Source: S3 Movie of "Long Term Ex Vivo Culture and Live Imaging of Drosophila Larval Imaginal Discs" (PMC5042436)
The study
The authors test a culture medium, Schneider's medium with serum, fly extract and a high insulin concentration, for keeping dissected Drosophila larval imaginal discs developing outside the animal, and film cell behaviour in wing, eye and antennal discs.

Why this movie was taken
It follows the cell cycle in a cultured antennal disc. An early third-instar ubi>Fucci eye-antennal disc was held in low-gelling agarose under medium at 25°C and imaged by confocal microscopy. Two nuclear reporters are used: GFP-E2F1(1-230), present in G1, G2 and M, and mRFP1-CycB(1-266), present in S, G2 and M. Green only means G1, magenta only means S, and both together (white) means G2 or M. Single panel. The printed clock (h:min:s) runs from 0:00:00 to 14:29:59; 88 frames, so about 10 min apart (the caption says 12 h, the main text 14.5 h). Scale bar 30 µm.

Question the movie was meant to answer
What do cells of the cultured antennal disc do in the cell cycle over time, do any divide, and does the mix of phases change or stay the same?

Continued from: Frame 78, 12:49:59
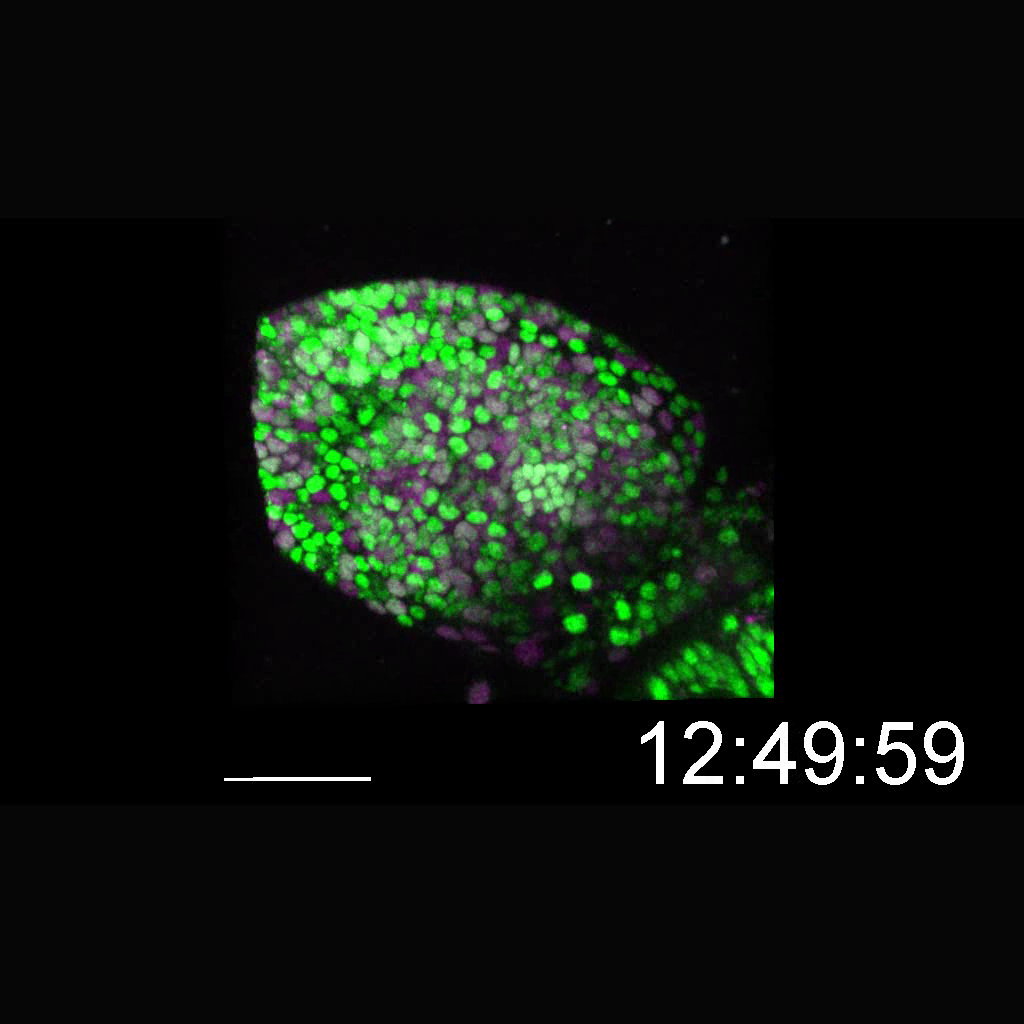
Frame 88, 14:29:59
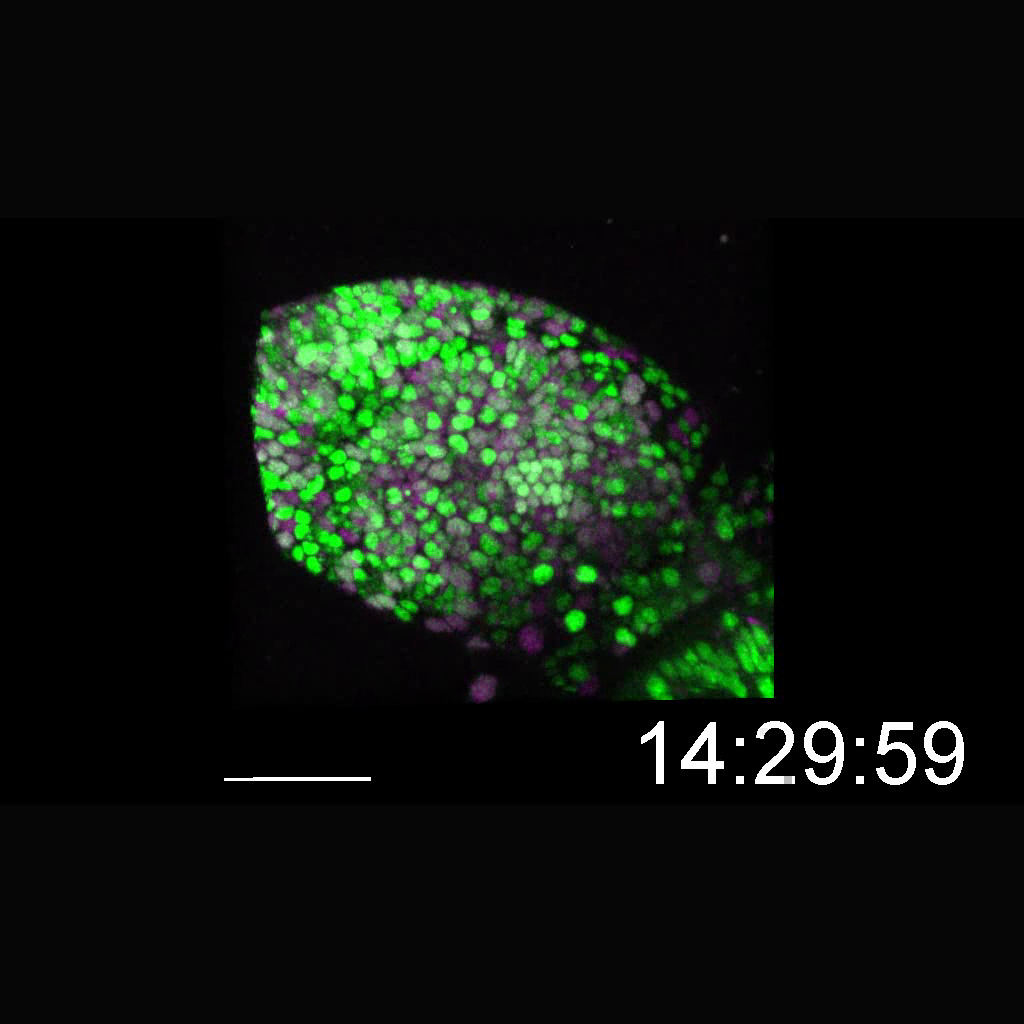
After fourteen and a half hours, the cultured disc is intact but its cells are cycling slowly at best. CycB-only nuclei are now few, and many central and marginal nuclei carry both reporters. At the lower edge, one small flattened nucleus, probably peripodial, gains some GFP-E2F1, as expected late in S or on entering G2, while adjacent nuclei remain mainly CycB-positive. No nucleus breaks down and leaves paired G1 daughters. The margin nucleus that gained GFP-E2F1 at about eight hours has now been double-positive for more than six hours.

The compact cluster has kept both reporters throughout, far too long for mitosis, so a G2 hold is the best explanation. Surviving nuclei of the loose G1 group and the large nuclei near the eye disc remain in G1.

Near the side margin, a small ring-shaped body with both reporters, present since about 9:40, fades near the end; it may be an engulfed or vacuolated dying cell. A few GFP-E2F1 specks remain, without widespread nuclear loss.

Overall, all phases are still represented, but the balance has moved from many S-phase nuclei and frequent division toward G1 and, above all, G2.

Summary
The antennal disc is a growing epithelium whose nuclei report their cycle phase by timed proteolysis: CRL4-Cdt2 removes GFP-E2F1 in S phase, and APC/C removes mRFP1-CycB from late mitosis through G1. At 0:00 the phases were intermingled, with many S-phase nuclei in the centre. During the first five hours many of these regained GFP-E2F1, and at least sixteen double-positive nuclei divided: each dispersed into a faint haze, lost CycB and left two small G1 nuclei, all within about 30 minutes. Even a flattened edge nucleus did so, at about 4:50. Division then faded; the last clear case ran from about 7:10 to 7:40.

Afterwards cells still passed slowly from S into G2 but stayed there. A compact cluster kept both reporters throughout, so most of it was probably held in G2, and a loose group stayed in G1. From about 9:00 several nuclei of that group shrank into GFP-E2F1-only fragments, probably by apoptosis.

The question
Cells of the cultured antennal disc do divide, and the movie shows it directly: double-positive nucleus, reporter haze, loss of CycB, two G1 daughters. Divisions are asynchronous and most frequent before about 4:00, become rare by 5:30 to 7:20, and cannot be followed after about 7:40.

The mix of phases changes. By an approximate count of nuclei in the imaged plane, those dominated by CycB fall from about 43% at the start to about 10% at 4:00, recover slightly around 7:00 to 8:00, and end near 8%. Nuclei with both reporters rise from about 38% to about 60%. The whole-field CycB signal falls until about 4:40 and then largely recovers, so steady bleaching alone does not explain this, but brightening GFP-E2F1 and changes in depth add uncertainty. Entry into S is the least certain step, since I could trace no nucleus through it and daughters beside the loose group stayed in G1 for hours. The culture therefore supports several hours of real cycling, followed by slowing with accumulation in G2 rather than general death.

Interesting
1. A compact cluster stays double-positive from 0:00 to 14:30, although its CycB signal dims by about a third. Two nuclei at its edge divide in the first 80 minutes, so the hold covers most of the group rather than the whole neighbourhood. It may be a developmental group, perhaps sensory precursors; in the wing disc, proneural cells at the prospective margin are G2-arrested (PMC3961188). I am fairly sure of the hold, but its identity is a guess. Staining for Atonal, Senseless and phospho-histone H3, and a pulse of String (Cdc25), would test this.

2. Division stops while cells still reach G2: a margin nucleus gained GFP-E2F1 at about 8:00 and was still double-positive at 14:30, although early G2 neighbours divided. Stress can lengthen G2 through JNK and loss of String (PMC6389326), and wing disc cells need ecdysone to keep proliferating (PMC8602387). I am confident of the decline but not of its cause. Adding a low dose of 20-hydroxyecdysone, changing the medium, imaging less often, or using a JNK reporter would separate these.

3. The loose G1 group draws together by 7:20, then loses about four of ten inner nuclei between about 8:50 and 11:00. A long G1 is well supported; apoptosis is likely but unproven. Dcp-1 staining or p35 expression would test death, and Dacapo staining with EdU would test cell-cycle exit. The CycB-only puncta seen at the start instead decline steadily to almost none, and may be debris from before or during dissection.

